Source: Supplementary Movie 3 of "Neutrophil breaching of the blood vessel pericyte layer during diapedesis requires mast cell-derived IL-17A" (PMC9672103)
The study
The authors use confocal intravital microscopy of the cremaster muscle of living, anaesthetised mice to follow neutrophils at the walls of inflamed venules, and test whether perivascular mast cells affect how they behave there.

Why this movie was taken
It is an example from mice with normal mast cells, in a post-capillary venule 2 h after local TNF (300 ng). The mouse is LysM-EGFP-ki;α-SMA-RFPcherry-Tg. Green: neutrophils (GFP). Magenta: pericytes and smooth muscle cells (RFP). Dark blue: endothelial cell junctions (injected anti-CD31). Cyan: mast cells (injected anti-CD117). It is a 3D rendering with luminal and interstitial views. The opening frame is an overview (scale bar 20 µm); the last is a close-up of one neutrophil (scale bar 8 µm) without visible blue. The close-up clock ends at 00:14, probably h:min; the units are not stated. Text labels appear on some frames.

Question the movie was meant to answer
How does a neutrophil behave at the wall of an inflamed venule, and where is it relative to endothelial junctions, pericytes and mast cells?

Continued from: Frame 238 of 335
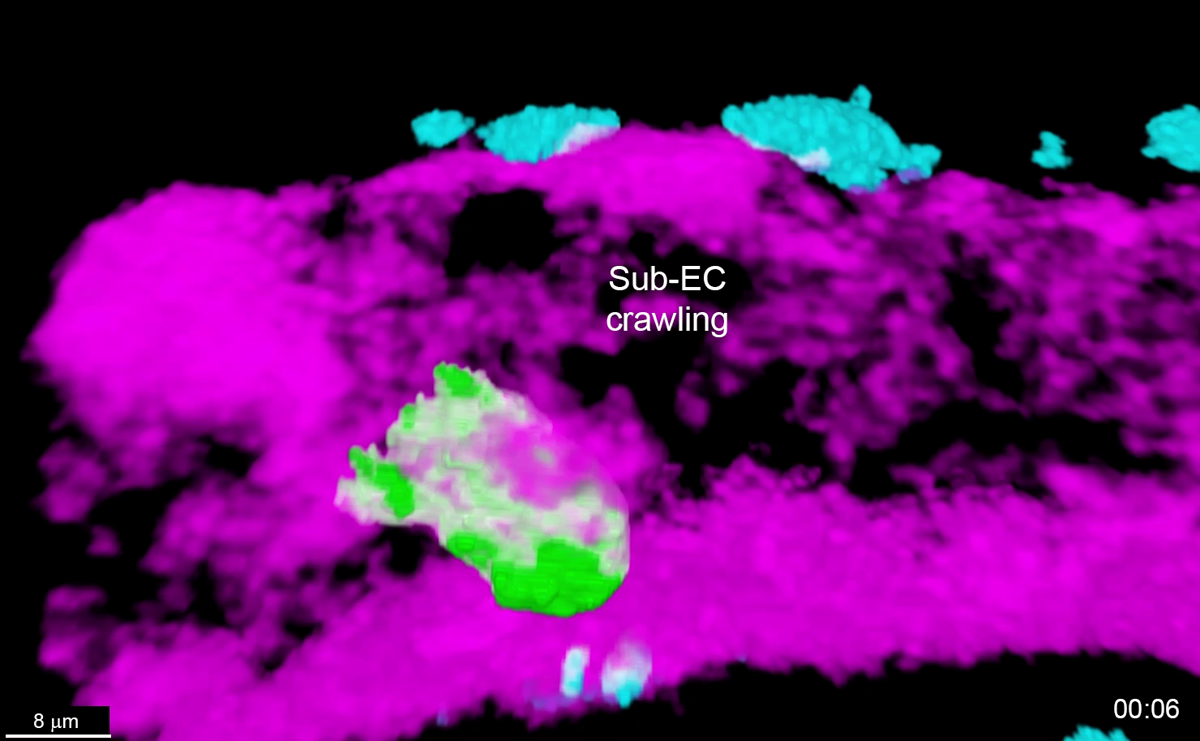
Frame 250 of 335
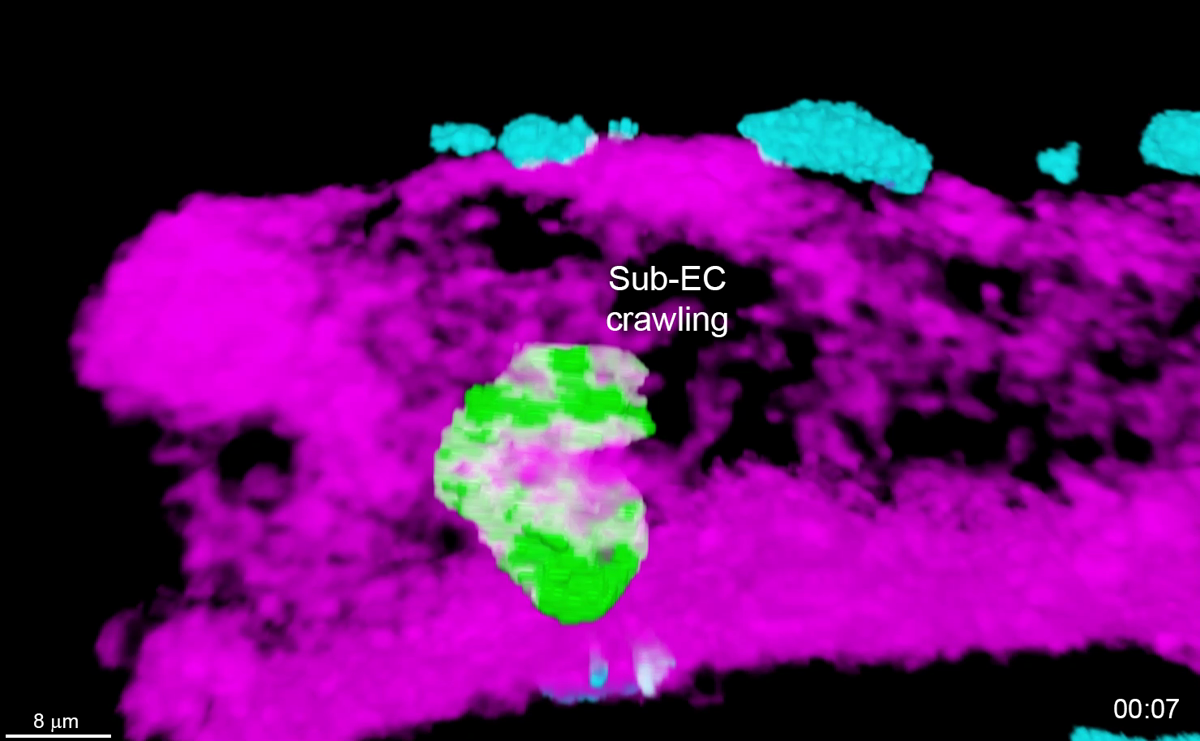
The neutrophil is changing direction beneath the pericytes rather than travelling far. In one step, probably about a minute, the sideways lobe retracts roughly 5 µm while the other broadens and swings several micrometres the opposite way, curving the cell into a C. After allowing for a small drift of the whole wall, the rear has stayed put beside the same mast-cell fragments. Competing actin-rich fronts could produce this switch, with an adherent rear or one still held near the endothelial pore; with CD31 hidden, the two cannot be separated.

RFP fills the C's notch, so the neutrophil may be bending around a pericyte process, or pericyte may simply cover part of it. The new front borders a patch of sparse pericyte signal, a possible exit, but no part has clearly emerged.

The pericyte opening I noted earlier has narrowed while another, about 5 µm wide, appears well away from the neutrophil; such rapid changes favour fluctuating dim signal over remodelling.

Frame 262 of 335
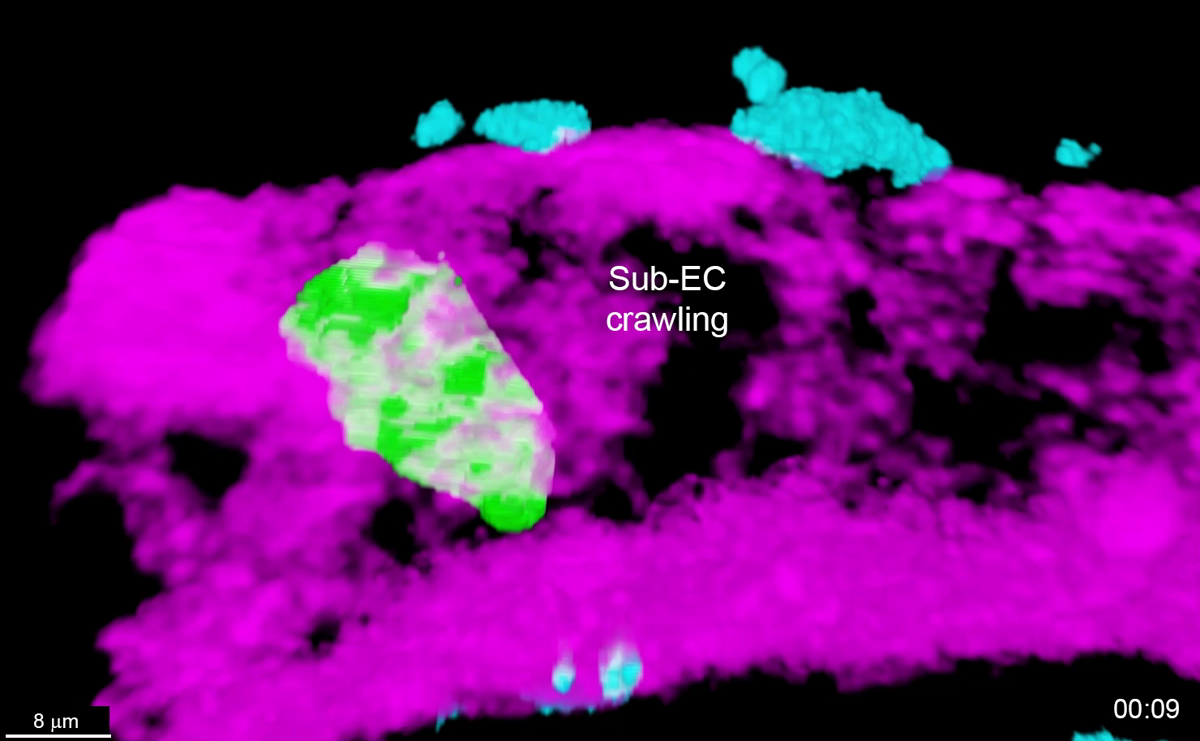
The neutrophil now travels beneath the pericytes, no longer only turning on the spot. First it straightens from the C: the lobe near the sparse patch is lost and the front extends roughly 10 µm toward a strongly RFP-positive pericyte region, stretching the cell to about 29 µm (its straight leading edge may be clipped). In the next step the rear pulls forward about 5 µm and narrows, and the cell shortens. Allowing for wall drift, the rear has moved roughly 7 µm between 00:07 and 00:09. Myosin II contraction and integrin release probably drive this catch-up.

A free rear argues against the cell still being held in the endothelial pore. RFP overlaps most of the body, consistent with continued sub-endothelial crawling, though clear areas near the front leave its depth uncertain.

The cell leaves the mast-cell fragments behind and passes up the sparse pericyte patch I suggested as an exit. It is heading across the wall toward the circled mast cell, the one its first process pointed at during the endothelial crossing: the gap between them falls from about 14 to 8 µm, without contact.

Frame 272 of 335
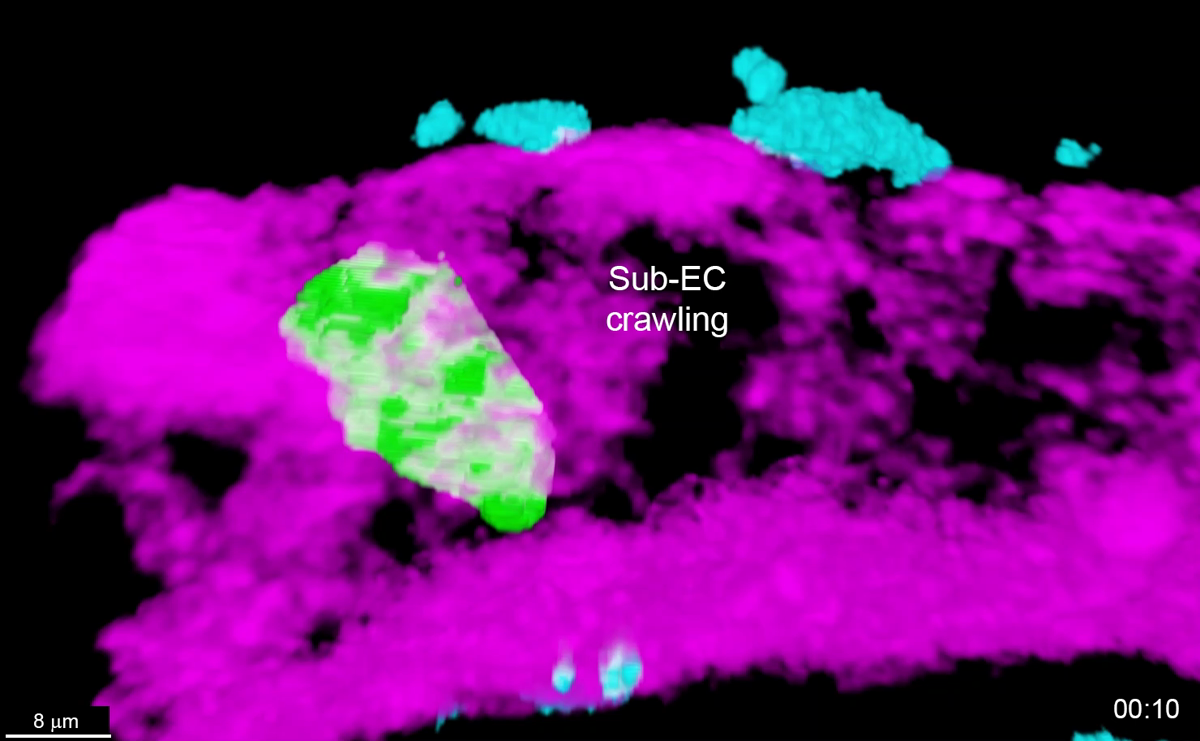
The neutrophil shows no further travel or change of shape, and although the clock moves from 00:09 to 00:10, this probably isn't a real pause. The dim pericyte mesh, which fluctuated at each earlier time step, is also identical down to its small openings, as are the mast cells. The display is therefore most likely still showing the same recorded volume, with the clock running slightly ahead of the image. This interval says nothing about whether the cell has stalled. Until now each new cell shape has appeared close to a clock step, one per minute, so earlier speeds per step still hold approximately, including the rear's advance.

The neutrophil remains in its shortened form after the rear caught up, with RFP over most of its body and clear patches at its front and narrow rear tip. It still appears to lie between endothelium and pericytes, with no part clearly emerging and no mast-cell contact.

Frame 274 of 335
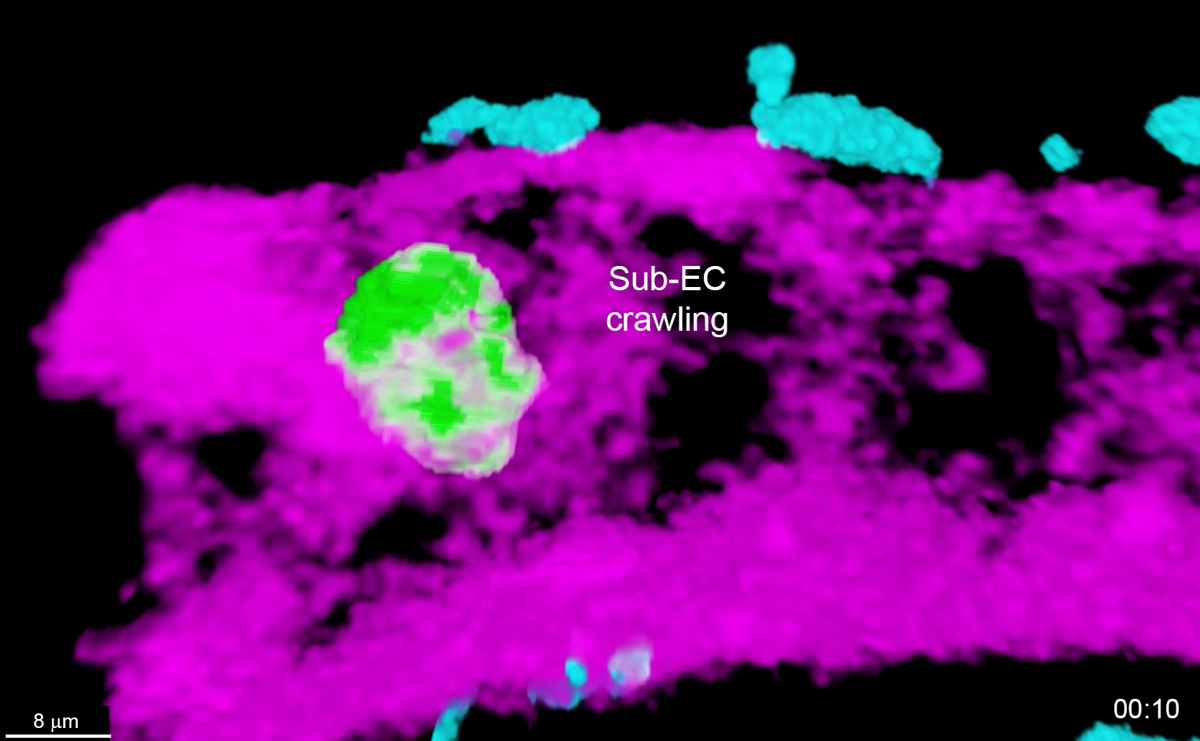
The neutrophil now draws itself in beneath the pericytes. Its narrow rear tip retracts roughly 4–5 µm while the front gains no ground, even pulling back slightly on one side after allowing for wall drift. The cell shortens from about 24 to 19 µm and becomes a blunt oval. Myosin II contraction at the rear, without matching actin-driven protrusion at the front, would produce this. It could be a pause before the cell repolarises or gathers at an exit.

The previously clear rear now overlaps RFP, while the clear patches at the front merge into a broad cap. That front may be entering a thinner part of the sleeve, but no pericyte opening is visible around it and no part has clearly emerged. Mast cells remain several micrometres beyond the front, without contact.

The pericyte mesh also changes while the clock stays at 00:10, supporting my suggestion that the image lagged the clock.

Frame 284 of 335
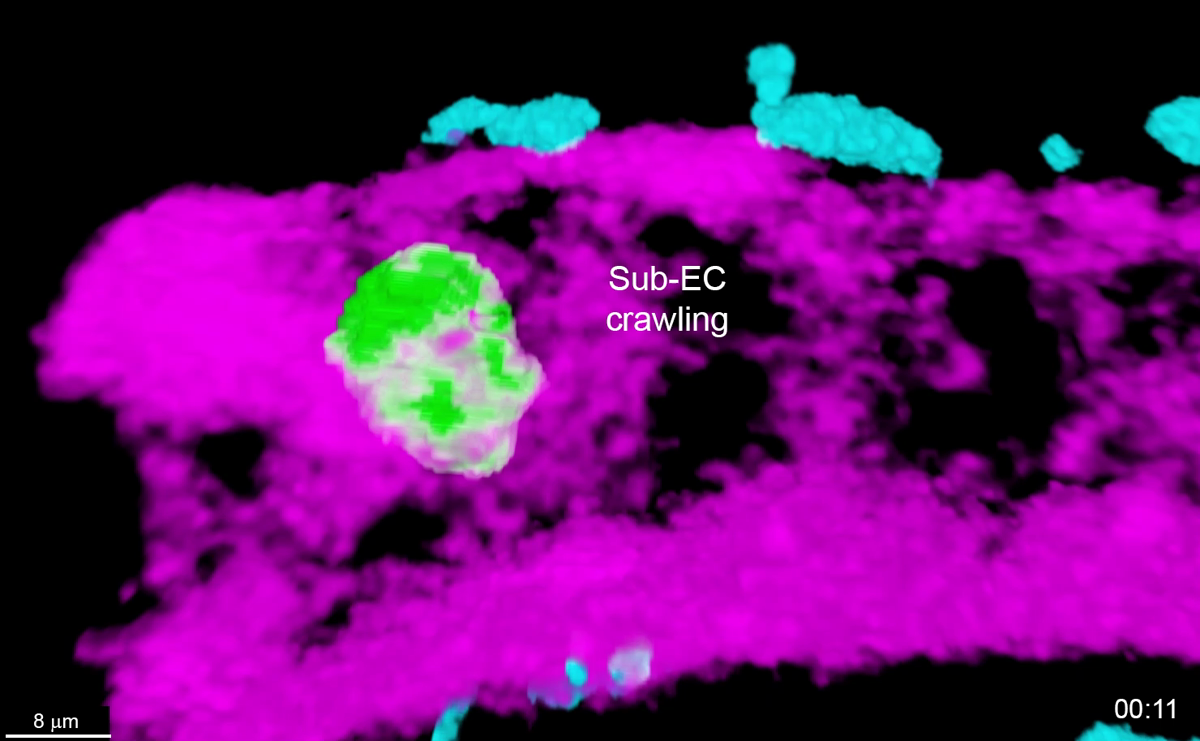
The neutrophil shows no new behaviour: it keeps the same compact oval outline and the same pattern of RFP overlap, still beneath the pericytes in the phase the authors call sub-endothelial crawling. The clock steps to 00:11, but every small opening in the pericyte mesh and every mast cell is also unchanged, so the movie is probably still showing the volume that appeared late in 00:10, with the clock again ahead of the image.

The lack of movement is therefore not evidence that the cell has stalled, or that it is adhering more firmly to pericytes. Whether its contraction leads to repolarisation or to squeezing through the sleeve remains open. The broad front still overlaps little RFP, but it has no clear pericyte opening around it, and the mast cells beyond it are still not in contact.

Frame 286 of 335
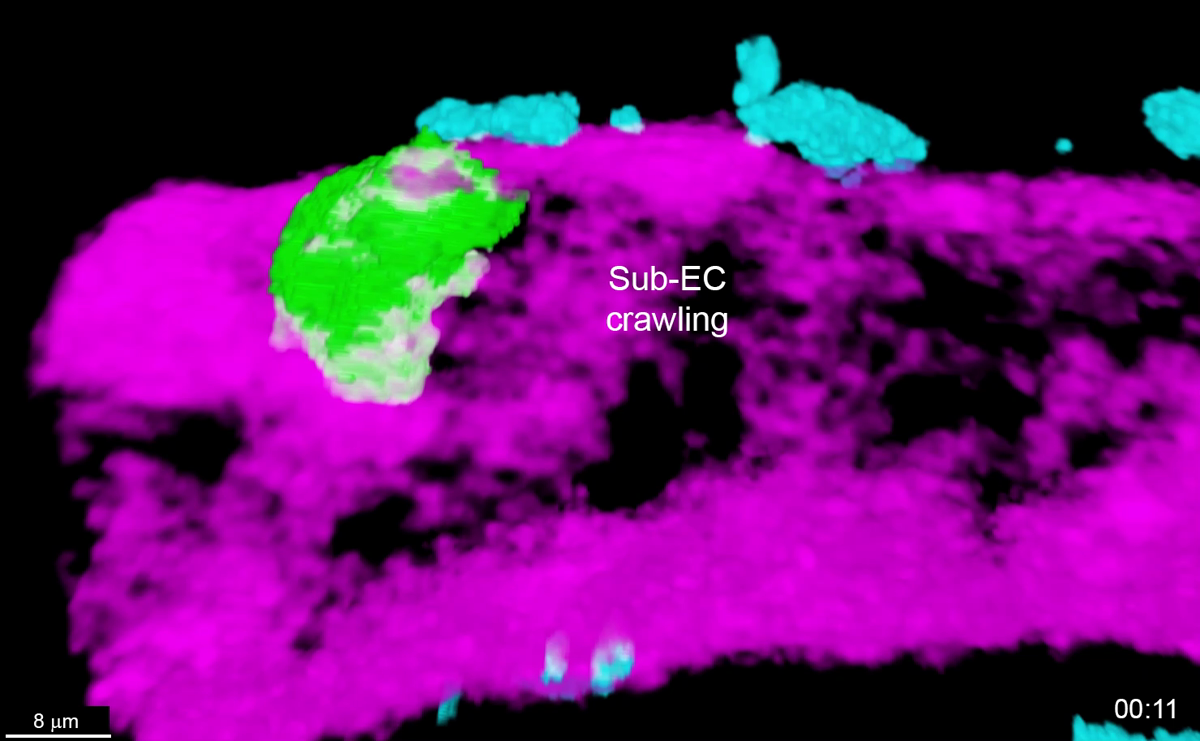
The neutrophil repolarises and crawls up to the circled mast cell, ending its compact phase. In one recorded step, probably about a minute, and allowing for wall drift, its front advances roughly 8 µm and fans out to about 19 µm wide. Its tip now meets one end of that mast cell on the pericyte sleeve's edge, apparently their first contact, though projection could hide a gap. The rear follows by a similar distance and narrows, so the cell has travelled rather than just extended. Renewed actin assembly at the front with myosin II contraction behind would explain this.

RFP overlap has receded to the rear and a patch near the mast cell, leaving most of the body clear. The cell may be starting to emerge through the pericytes there, but no opening is visible and the label still reads sub-endothelial crawling.

This is the mast cell toward which the neutrophil first extended, and the gap between them has shrunk or held at every step since, from about 18 µm. That path suits guidance by a local signal, although one encounter could be chance.

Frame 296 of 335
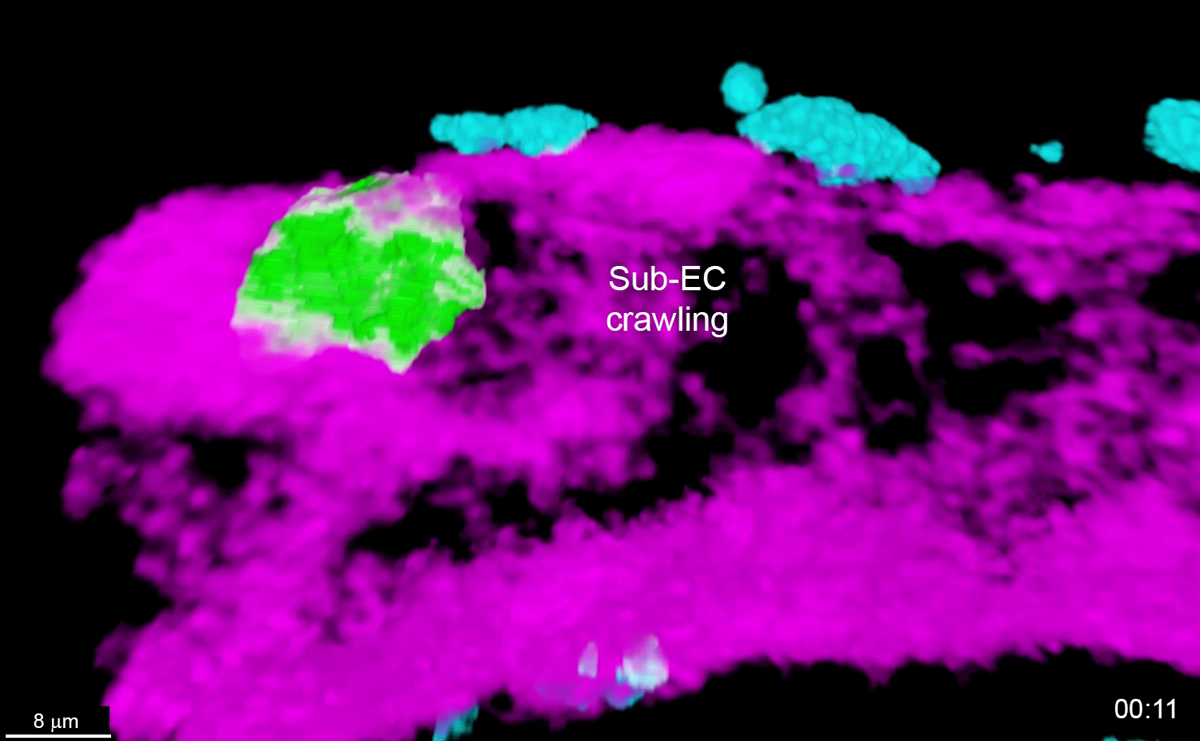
The neutrophil breaks off its apparent contact with the mast cell and gathers itself beside it. In one recorded step, allowing for wall drift, its front pulls back about 2–3 µm, leaving a similar gap, while its narrow rear draws in about 3 µm. The cell shortens from roughly 20 to 15 µm and shifts about 4 µm sideways along the wall. Contraction by myosin II, with the front's actin protrusion partly collapsing, would explain this. The contact was therefore brief, or only a projection overlap, and shows no firm adhesion to the mast cell, though diffusing mediators could still reach the neutrophil.

RFP now overlaps mainly the cell's margins, leaving a broad clear centre. This could be the cell bulging out through a thin part of the sleeve while its edges stay beneath, but the label still reads sub-endothelial crawling. A small opening of about 3 by 5 µm appears beside the neutrophil, a candidate exit, although earlier openings in this dim mesh came and went.

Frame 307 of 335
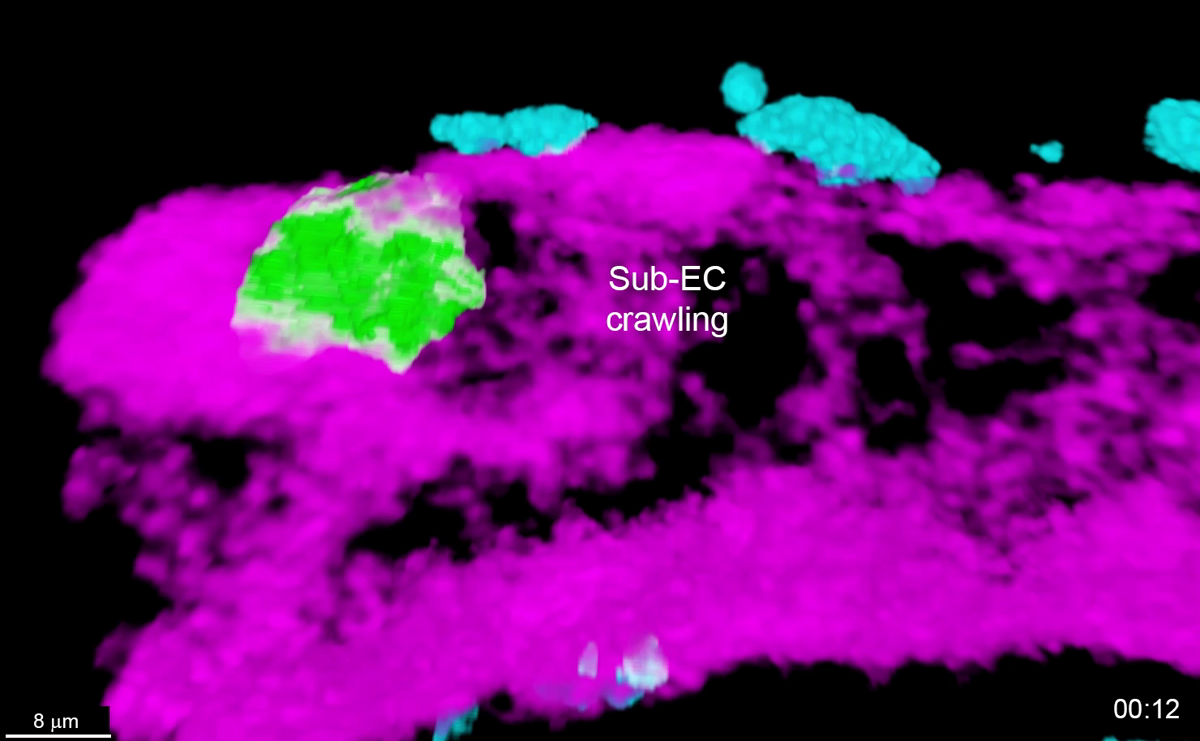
The neutrophil shows no new behaviour: it keeps the same gathered shape, the same RFP overlap at its margins and the same narrow gap from the mast cell. The clock steps from 00:11 to 00:12, but the fluctuating pericyte mesh is also unchanged down to its small openings, so the movie is probably still showing the same recorded volume, as at the two previous clock steps. The stillness is therefore not evidence that the neutrophil has stalled beside the mast cell, or that mast-cell mediators are holding it there.

The small pericyte opening beside the neutrophil is still present, but because this is probably the same volume, it has not been shown to persist and is no stronger a candidate exit. The cell has put no process into it and is still labelled as crawling beneath the endothelium, so whether it crosses the sleeve there remains open.

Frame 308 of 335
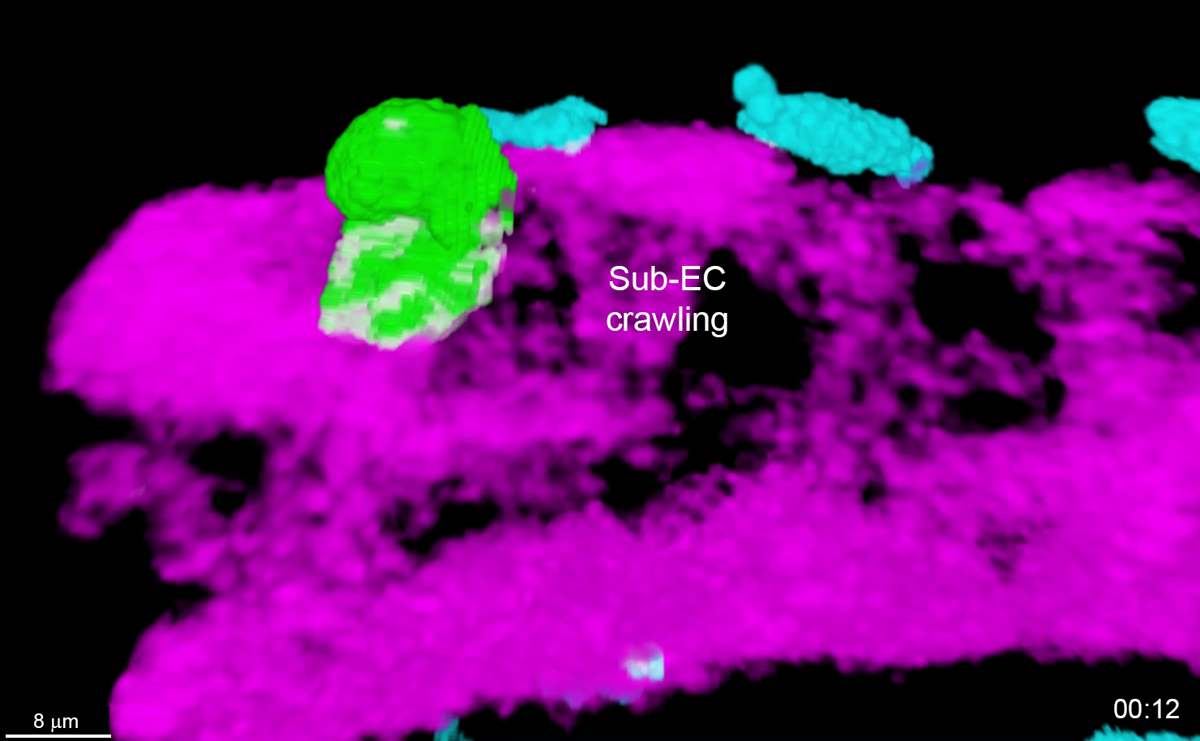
The neutrophil now appears to push through the pericyte sleeve, its second barrier, right beside the circled mast cell. In one recorded step, with little wall drift, a smooth, rounded bulge about 14 µm wide advances some 6 µm past the sleeve's edge. It is free of RFP overlap and partly covers the remaining portion, whose margins still overlap RFP. The cell is thus probably half out, the front swelling where confinement ends and the rear still beneath the pericytes. Actin-driven protrusion with myosin II squeezing from behind would explain this. The sharp boundary could instead mean a second neutrophil overlapping it, and the label still reads sub-endothelial crawling.

The bulge hides about a quarter of the mast cell, so the two are touching or overlap in depth. My earlier "breaking off" was therefore only a temporary withdrawal, and exit here strengthens, without proving, a local mast-cell influence. The small opening I noted lies at the cell's flank, so the exact gap remains uncertain.

